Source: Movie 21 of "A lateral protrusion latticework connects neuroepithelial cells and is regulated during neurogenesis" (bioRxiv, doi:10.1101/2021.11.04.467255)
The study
The authors label scattered cells in the neuroepithelium of the chick embryonic spinal cord and use live imaging and electron microscopy to study membrane protrusions at the cells' apical endfeet (the cell ends that make up the surface facing the fluid-filled lumen of the neural tube), including sub-apical protrusions.

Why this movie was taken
Most of the study's movies are short with frames seconds apart. Here the interval was lengthened to reduce bleaching and light damage, so that sub-apical protrusions could be followed for longer. Neural tubes were electroporated at stage HH10-12 with the membrane marker pm-eGFP (shown in grey), which labels only some cells; dark areas may therefore contain unlabelled cells. No drug or mutant protein is listed for this movie. Explants at HH17-18 are viewed enface, from the apical side. Each frame is a maximum projection of a deconvolved stack (normally 10 planes, 0.5 µm apart). Single panel; one frame per minute, printed clock 0 to 60 min. Scale not given.

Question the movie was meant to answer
How do the endfeet and their membrane protrusions behave over one hour?

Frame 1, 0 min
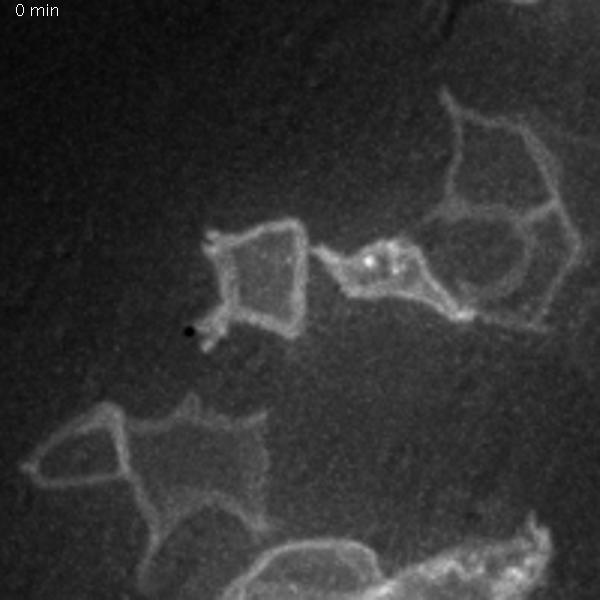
The neuroepithelium of the embryonic spinal cord is a single layer of elongated progenitors, each sending an apical endfoot to the lumen. In this tissue, cadherin-based adherens junctions backed by actomyosin hold the endfeet together just below the surface, while nuclei move up and down, cells divide apically and newborn neurons eventually withdraw. pm-eGFP marks the plasma membrane of scattered cells, so the dark areas are probably filled by unlabelled endfeet, against which a labelled cell's protrusions stand out. Sampling once a minute tests whether these protrusions persist, retract or re-form while the endfoot changes shape.

At the start, the labelled endfeet are mostly polygonal and differ widely in apical area. The central four-sided endfoot already extends short, forked protrusions from two corners on the same side, where it probably meets several unlabelled neighbours. Its small neighbour tapers to a point at each end and holds bright internal puncta, possibly endocytic vesicles or folded membrane; it could be constricting, but one frame cannot show that. A larger, fainter endfoot bears a stubby protrusion partway along an edge, so protrusions are not confined to corners. Because the projection merges depths, I cannot yet tell which lie below the junctions.

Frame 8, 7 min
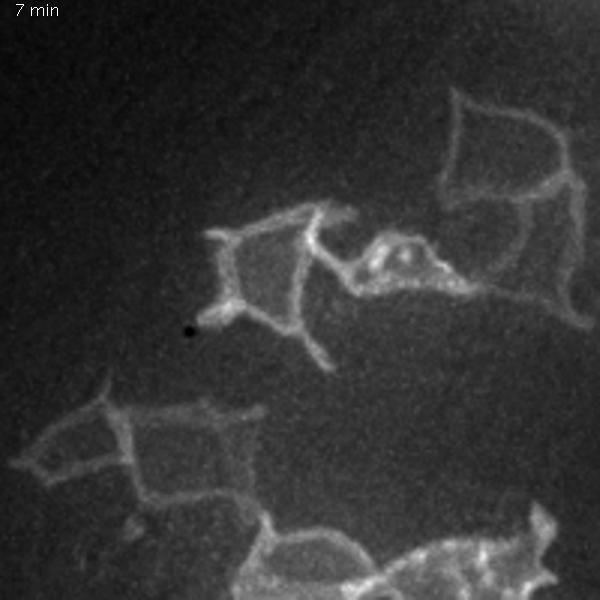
The endfeet hold their polygonal outlines while building and withdrawing protrusions within minutes, so their corners are sites of rapid membrane turnover. The central endfoot loses its forked lower corner protrusion by 1-2 min, then grows a new one there that is stout by 6-7 min. Its two opposite corners, bare at first, also extend: one process appears faintly, is long and slender by 5 min, then becomes shorter and brighter, while the other peaks at about 5 min and shortens. Local actin assembly and disassembly probably drive this, though actin is not labelled; protrusions on mouse spinal cord progenitors contain F-actin and last a median of about 4 min [PMC11789279].

The small neighbour's tapered end now meets the central endfoot; whether they adhere or merely overlap in projection is unclear. Its far half is cut off by a gap at 2 min, is joined only by a dim waist at 3-5 min and is continuous again by 6-7 min. Its narrowing is therefore reversible, and part of it is probably membrane leaving the imaged depth rather than sustained constriction. The large, faint endfoot loses its mid-edge protrusion by 2 min, its bowed border straightens, and by 6-7 min a spur continuous with the brighter labelled endfoot below bridges to it.

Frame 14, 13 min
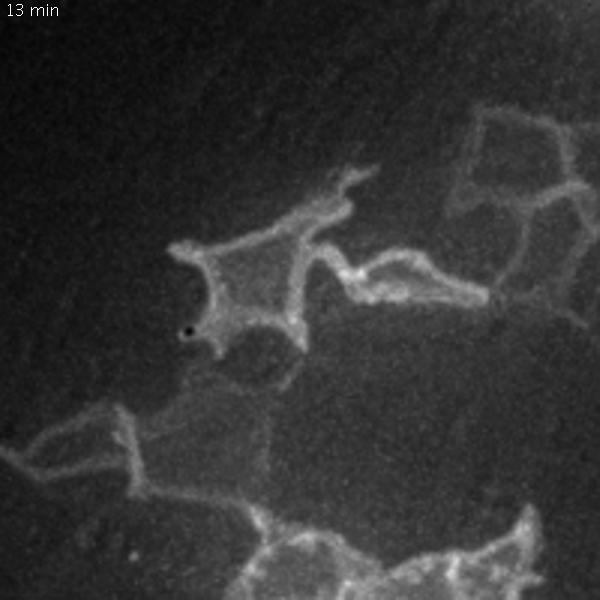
The central endfoot now reaches much farther beneath or between its unlabelled neighbours, building a broad sheet tipped with a fine process at one corner. A detached bright spot at 9 min is probably that process's tip, its shaft faint or out of the imaged depth. By 10 min a thread about one endfoot-width long points back to the corner. Its base broadens at 11-12 min, then the thread collapses to a kinked stub within a minute. This suggests a filopodium-like process on a lamella-like base, probably actin-driven.

The opposite side also remodels: one corner spreads into a sheet, while the other withdraws its process and at 11 min continues into a curved strand. By 12-13 min a small gap separates that strand from the central endfoot and its outer end joins the faint endfoot's corner, so either cell could own it. The faint endfoot also raises a peak toward the central endfoot from 10 min, and together they outline a rounded dark area, probably an unlabelled endfoot. The central endfoot's border bows inward there, perhaps pushed by that neighbour or drawn out at its corners.

The small neighbour's puncta brighten, then fade sharply by 12 min, perhaps by trafficking or fusion, while its connection to the central endfoot persists.

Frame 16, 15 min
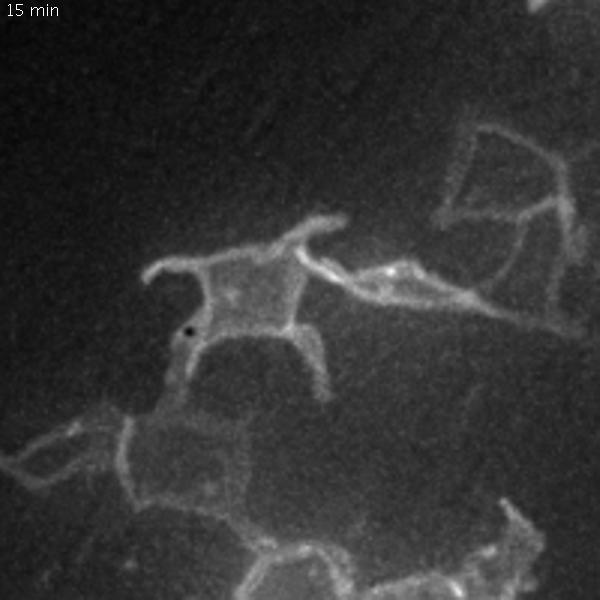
The central endfoot now extends from all four corners at once while its body stays four-sided and about the same size, so protrusive activity is largely separate from change in apical area. Its two lower processes lengthen mostly between 14 and 15 min, embracing the dark area that is probably an unlabelled endfoot; one reaches the faint endfoot beyond. Because the border between them stays only gently curved, this favours protrusion at the corners over inward pushing by that neighbour. Of the upper corners, one sharpens from a stub into a slender, then hooked process, while the other loses its forked tip and keeps a blunter extension.

The strand around the same dark area is reduced at 14 min to a short spur on the faint endfoot's corner, which suggests that this cell made at least part of it; the spur is gone by 15 min, and the faint endfoot's facing border recedes. The small neighbour narrows again and its link to the central endfoot, which carries a rounded bulge at 14 min, straightens. Its far end tapers into a tail that runs along the lower border of an adjoining faint endfoot, so only its brighter first part is clearly its own. It could be under tension, though it has re-broadened before.

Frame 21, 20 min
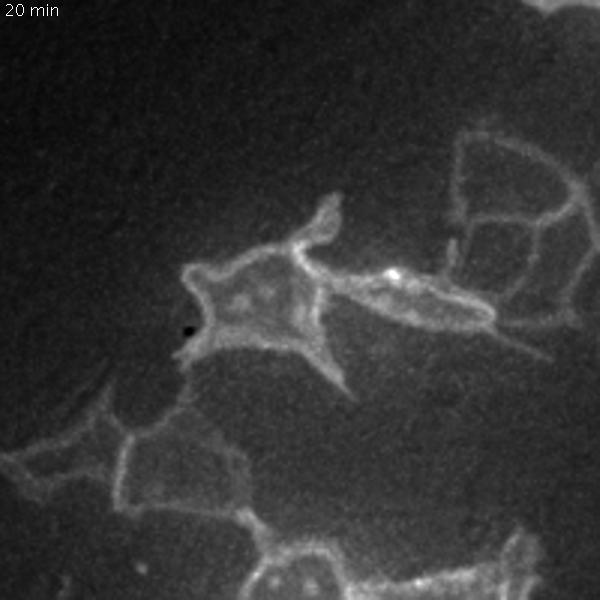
The central endfoot shifts its protrusions among its corners, so the four-corner extension was a passing state, and it now also enlarges: its outlined area is about a quarter greater at 20 min than at 15. Its hooked upper process draws back to a blunt corner, and the process reaching the faint endfoot shortens between 16 and 18 min. The opposite lower process carries a bright bead at 16 min, lengthens by 18, shortens by 19 and is a tapered spike at 20. The remaining upper process persists but changes from paddle to spike to club. The inward-bowed border stays as the lower processes fluctuate, so resting tension or the unlabelled neighbour's shape may also maintain it.

The faint endfoot sends a fine thread toward the bead at 17 min, lost by 18, and another toward the shortened corner at 20. Such brief reach suggests probing, though contact is unproven.

The small neighbour broadens, its far end rounds and then extends a thin filament at 19-20 min, diverging from the adjoining faint endfoot's border. This again argues against sustained constriction. Its bright puncta return, consistent with membrane trafficking or folding.

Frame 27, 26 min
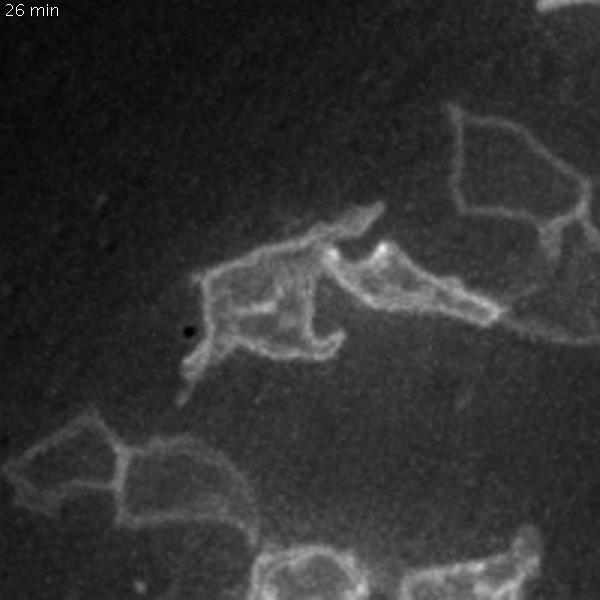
The central endfoot keeps changing which corners protrude, and now also the direction in which they point. Meanwhile its outlined area peaks at 22-23 min, at about one and a half times its starting size, perhaps because apical actomyosin relaxes or unlabelled neighbours yield, and eases slightly by 26. The lower process beneath the small neighbour collapses from a spike to a stub within a minute, rounds into a bulb at 22 min, then re-extends sideways and ends as an upturned hook. The opposite lower corner stays short until it sends a thread toward the faint endfoot at 25 min, then largely withdraws it by 26. The upper process persists throughout, cycling between spike, club and spade, which suggests local actin remodelling.

The border between the lower corners flattens by 24-25 min and bulges slightly outward by 26, so its inward bow was reversible. The faint endfoot's peak recedes too, so local tension or the unlabelled neighbour's shape may have changed. Streaks appear and shift within the central endfoot, perhaps folds or microvilli on its apical membrane.

The small neighbour's link shortens and thickens at 23-25 min, then its body becomes wedge-shaped and notched. Their close contact persists, though adhesion remains unproven.

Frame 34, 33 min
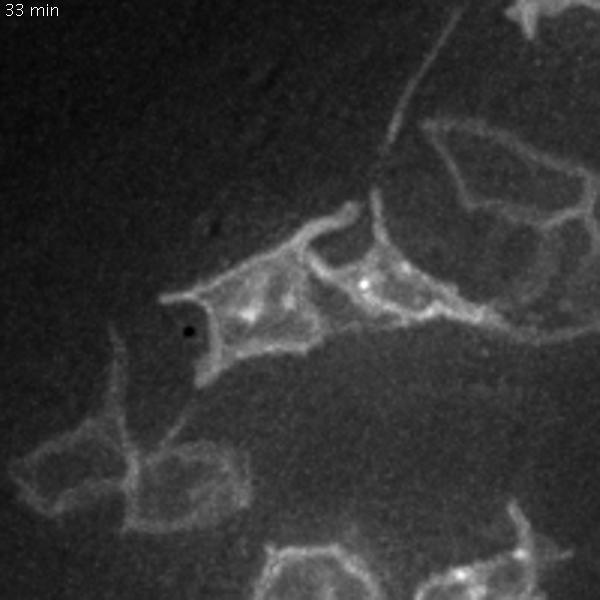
The endfeet now reach farther and repeatedly bridge the gaps between labelled neighbours, so their protrusions can link non-adjacent borders, though only briefly. By 27 min the central endfoot's upturned hook has reached the small neighbour and closes off a dark gap, probably an unlabelled endfoot. This bridge thins to a thread at 28 min, comes free by 29 and is withdrawn by 30. The small neighbour then sends a spur back at 31 min, re-forming the link by 32, which is faint at 33. Both cells therefore seem to contribute, while their older connection persists.

Longer threads appear too. The leftmost faint endfoot grows a slender process from 28 min, longest near 30. At 31 min the central endfoot's lower corner sends a thread toward that cell's faint partner, and at 32-33 the partner sends one back, nearly joining them. On its other side the partner loses its bridge to the brighter endfoot below at 30 min, nearly regains it at 31 and is clear of it from 32. Beyond the small neighbour's lengthening spike, a filament nearly three times longer appears within two minutes; the gap between them leaves its cell of origin uncertain. Such thin, fast processes suggest filopodium-like actin assembly.

The central endfoot's long-quiet upper corner extends again by 33 min.

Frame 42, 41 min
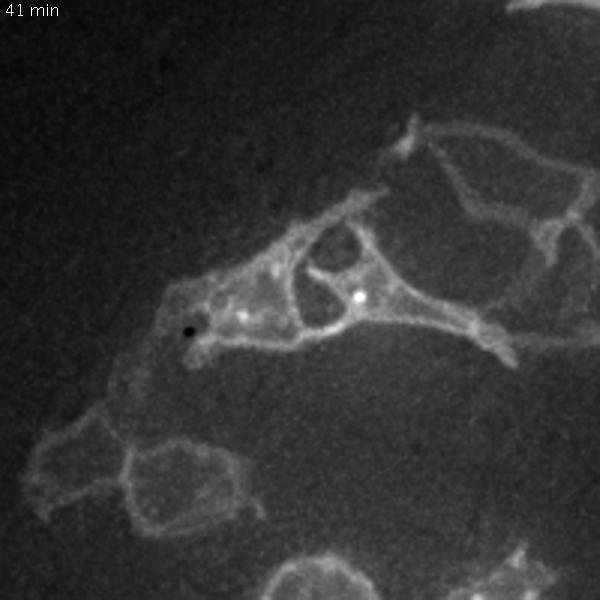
The endfeet now exchange one set of contacts for another, showing that even long-lasting links are reversible. The small neighbour's older connection thins by 36 min, then becomes an arm whose tip is free by 39-40, so its persistence did not mean stable adhesion. Meanwhile, its upper process meets the central endfoot's at 37; the join opens by 39 and re-forms by 41 as both change shape. Below, the small neighbour's spur reaches out at 34-36 and withdraws; the central endfoot then extends its own corner from 39 and closes the gap by 41. Together they encircle dark space, probably unlabelled endfeet, with the free arm partly dividing it. The central endfoot's outlined area shrinks by about a fifth between 30 and 39 min, so its earlier enlargement was largely reversible.

On the other side, the central endfoot's corner curves toward the leftmost faint endfoot at 36; beads at 37-38 become a continuous bridge by 39, then a faint, sheet-like band at 41. Both cells may contribute.

The long filament shortens sharply at 33-34 and is continuous with the small neighbour's process at 35, but its last fragment lies at the corner of the upper of the faint endfeet beyond the small neighbour, so either cell could be its source.

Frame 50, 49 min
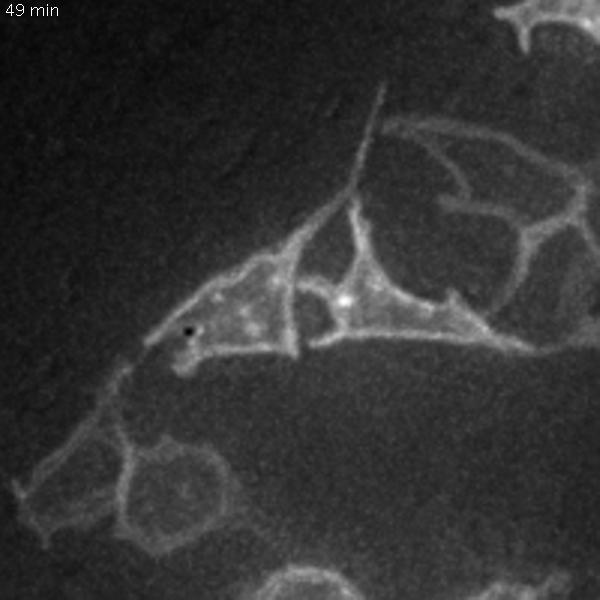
The endfeet break and remake contacts independently at different corners, so one link can fail without releasing the whole cell. A beaded thread at 42 min becomes a continuous strand from the small neighbour to the corner of the upper far-side faint endfoot by 44. At 45 that strand is gone and the upper join with the central endfoot has opened, leaving two free processes. By 46 a beaded thread again continues from the small neighbour's tapering spike, so this cell can probably make such filaments. The central endfoot's process curves back toward the spike at 47, and the join re-forms by 48; at 49 a longer thread passes the faint corner, though either cell could be its source.

The lower link turns beaded at 44 and breaks by 46, leaving a fragment that suggests thinning, or a shaft outside the imaged depth. The small neighbour's arm touches the central endfoot at 43, separates, and regains it by 49, restoring an older contact. Its far end spreads into a ruffled sheet at 48, then narrows within a minute, probably through actin remodelling. On the other side, the leftmost faint endfoot's bridge stays a broad band until 45 min, sharpens into strands at 46-47 and leaves a small gap by 49.

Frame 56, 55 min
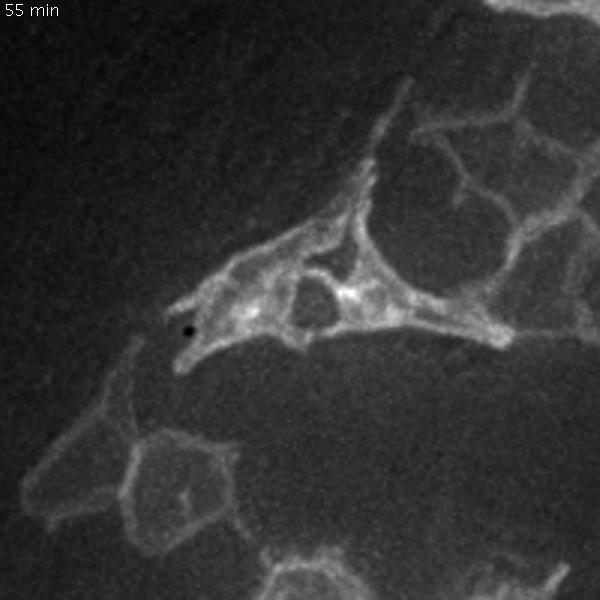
The central endfoot now shows that it can make the long filament as well as broad sheets. When the small neighbour's upper spike separates at 51-52 min, the thread stays continuous with the central endfoot's process, resolving the earlier doubt about its source, at least for this thread. The process widens into a ruffled sheet at 53-54 and covers or meets the spike's tip, re-forming the join while the thread persists, perhaps through local actin reorganisation.

The lower link closes at 50-51, opens at 52-53 and closes again from 54. The small neighbour's arm pulls free by 52, thickens, then rejoins as an arch at 55. The central endfoot's facing membrane spreads at that moment, ringing a small, rounded dark area, probably part of an unlabelled endfoot seen below the surface; projection cannot show whether it is being squeezed.

The central endfoot's outer corner draws back at 51, nearly meets the leftmost faint endfoot again at 52, then withdraws from 53 and leaves a wider gap. The upper far-side faint endfoot loses its inner spur by 53, extends a new process outward at 54-55 and has a short inner spur again at 55.

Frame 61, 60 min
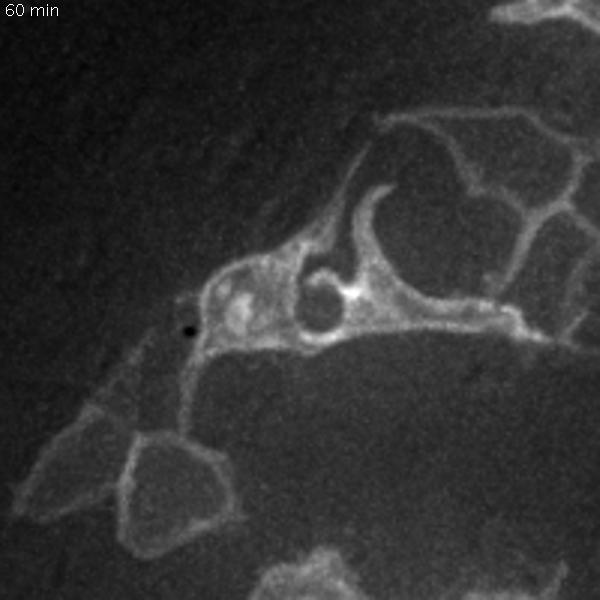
The central endfoot and its small neighbour separate at their upper join while keeping the lower link, so their contacts can be lost one at a time, which fits local control. The spike comes free and bent by 58 min and is curled at 60. The long thread stays with the central endfoot, supporting the source assigned earlier. It meets or overlaps the upper far-side faint endfoot's corner from 56, passes beyond it at 59 and falls just short at 60, while its base thickens into a taper.

The small neighbour's arch opens by 56, leaving an arm that stays free and then curls around the rounded dark area, probably an unlabelled endfoot, without clearly closing the ring. The lower link brightens there, perhaps from folded membrane.

The central endfoot's outer side rounds as one corner withdraws and the other sends a process that reaches the faint polygonal endfoot's border by 60. The upper far-side endfoot's outward process is gone by 58. After an hour, protrusions still turn over within minutes, probably through actin remodelling, with no obvious slowing. By contrast, the border that the leftmost faint endfoot shares with its polygonal partner has never opened, as expected if junctions hold true neighbours together while protrusions come and go.

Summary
Neuroepithelial progenitors tile the lumen with apical endfeet, known from other work to be joined by cadherin junctions backed by actomyosin. pm-eGFP outlines scattered cells; unlabelled endfeet probably fill the dark gaps. At 0 min the endfeet are mostly polygonal, with short processes concentrated at corners. The central endfoot makes threads, sheets and clubs that change within minutes, and by 15 min it extends from all four corners while its body keeps a similar size. It then enlarges to about one and a half times its starting area by 22-23 min and loses most of that gain by 36-39. Its lower border loses its inward bow by 26 min. From about 27 min more processes bridge gaps between labelled cells, but these links open and re-form independently, even the small neighbour's long-lasting one. By 49 min the small neighbour has become a multi-armed cell, and a long thread projects beyond its upper join with the central endfoot. A similar thread clearly belongs to the central endfoot by 51-52 min. At 60 min the two cells are linked below but separate above, and still remodelling. Throughout, two adjacent faint endfeet keep their shared border. Actin probably drives the protrusions: it is unlabelled here, but in a companion movie F-tractin extends into similar ones.

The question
Partly answered. The movie clearly shows that, over an hour, endfeet keep an apical presence while continually reshaping, and that their protrusions extend, retract, widen, curl and reach across gaps within minutes. Corner activity at 15 min, the reoriented hook at 26, the multiple links and long thread at 49, and the remaining lower link at 60 show this best. Most individual processes last minutes, although some corners remain active much longer; a companion hour-long movie likewise shows persistently active corners around a lasting border between adjacent endfeet. The maximum projection cannot establish which processes are sub-apical, or distinguish adhesion from overlap, although a depth series in the same study places similar protrusions beneath the N-cadherin junctions. One-minute sampling misses faster steps, and unperturbed movies cannot reveal function or mechanism.

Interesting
1. Large protrusions mostly arise at corners. Meeting points of several cells could offer weaker junctions or local actin regulators. I am fairly confident of the pattern here, but not the cause. Imaging labelled actin with ZO-1 or a tricellular-junction marker, then mapping initiation sites, would test it.

2. Labelled, apparently non-adjacent cells repeatedly regain contact, sometimes with both extending, while truly adjacent ones keep a steady border. The brief contacts could be signalling, adhesion or chance meeting, since contacts with unlabelled cells are invisible. In mouse spinal cord, progenitor protrusions contain the Notch ligand DLL1 and can reach non-neighbours [PMC11789279]. Confidence in a preference here is low. Two-colour mosaics, contact reporters and comparison with randomised protrusion directions would help.

3. By 60 min, processes from the two cells nearly encircle a small, rounded dark area. They may be wrapping or squeezing part of an unlabelled endfoot, perhaps one leaving the surface, or merely outlining it in projection. The near-ring is clear; its meaning is uncertain. Sparse labelling over a ubiquitous second-colour membrane marker, with depth-resolved imaging, would identify it; laser cuts of the arms could test squeezing.

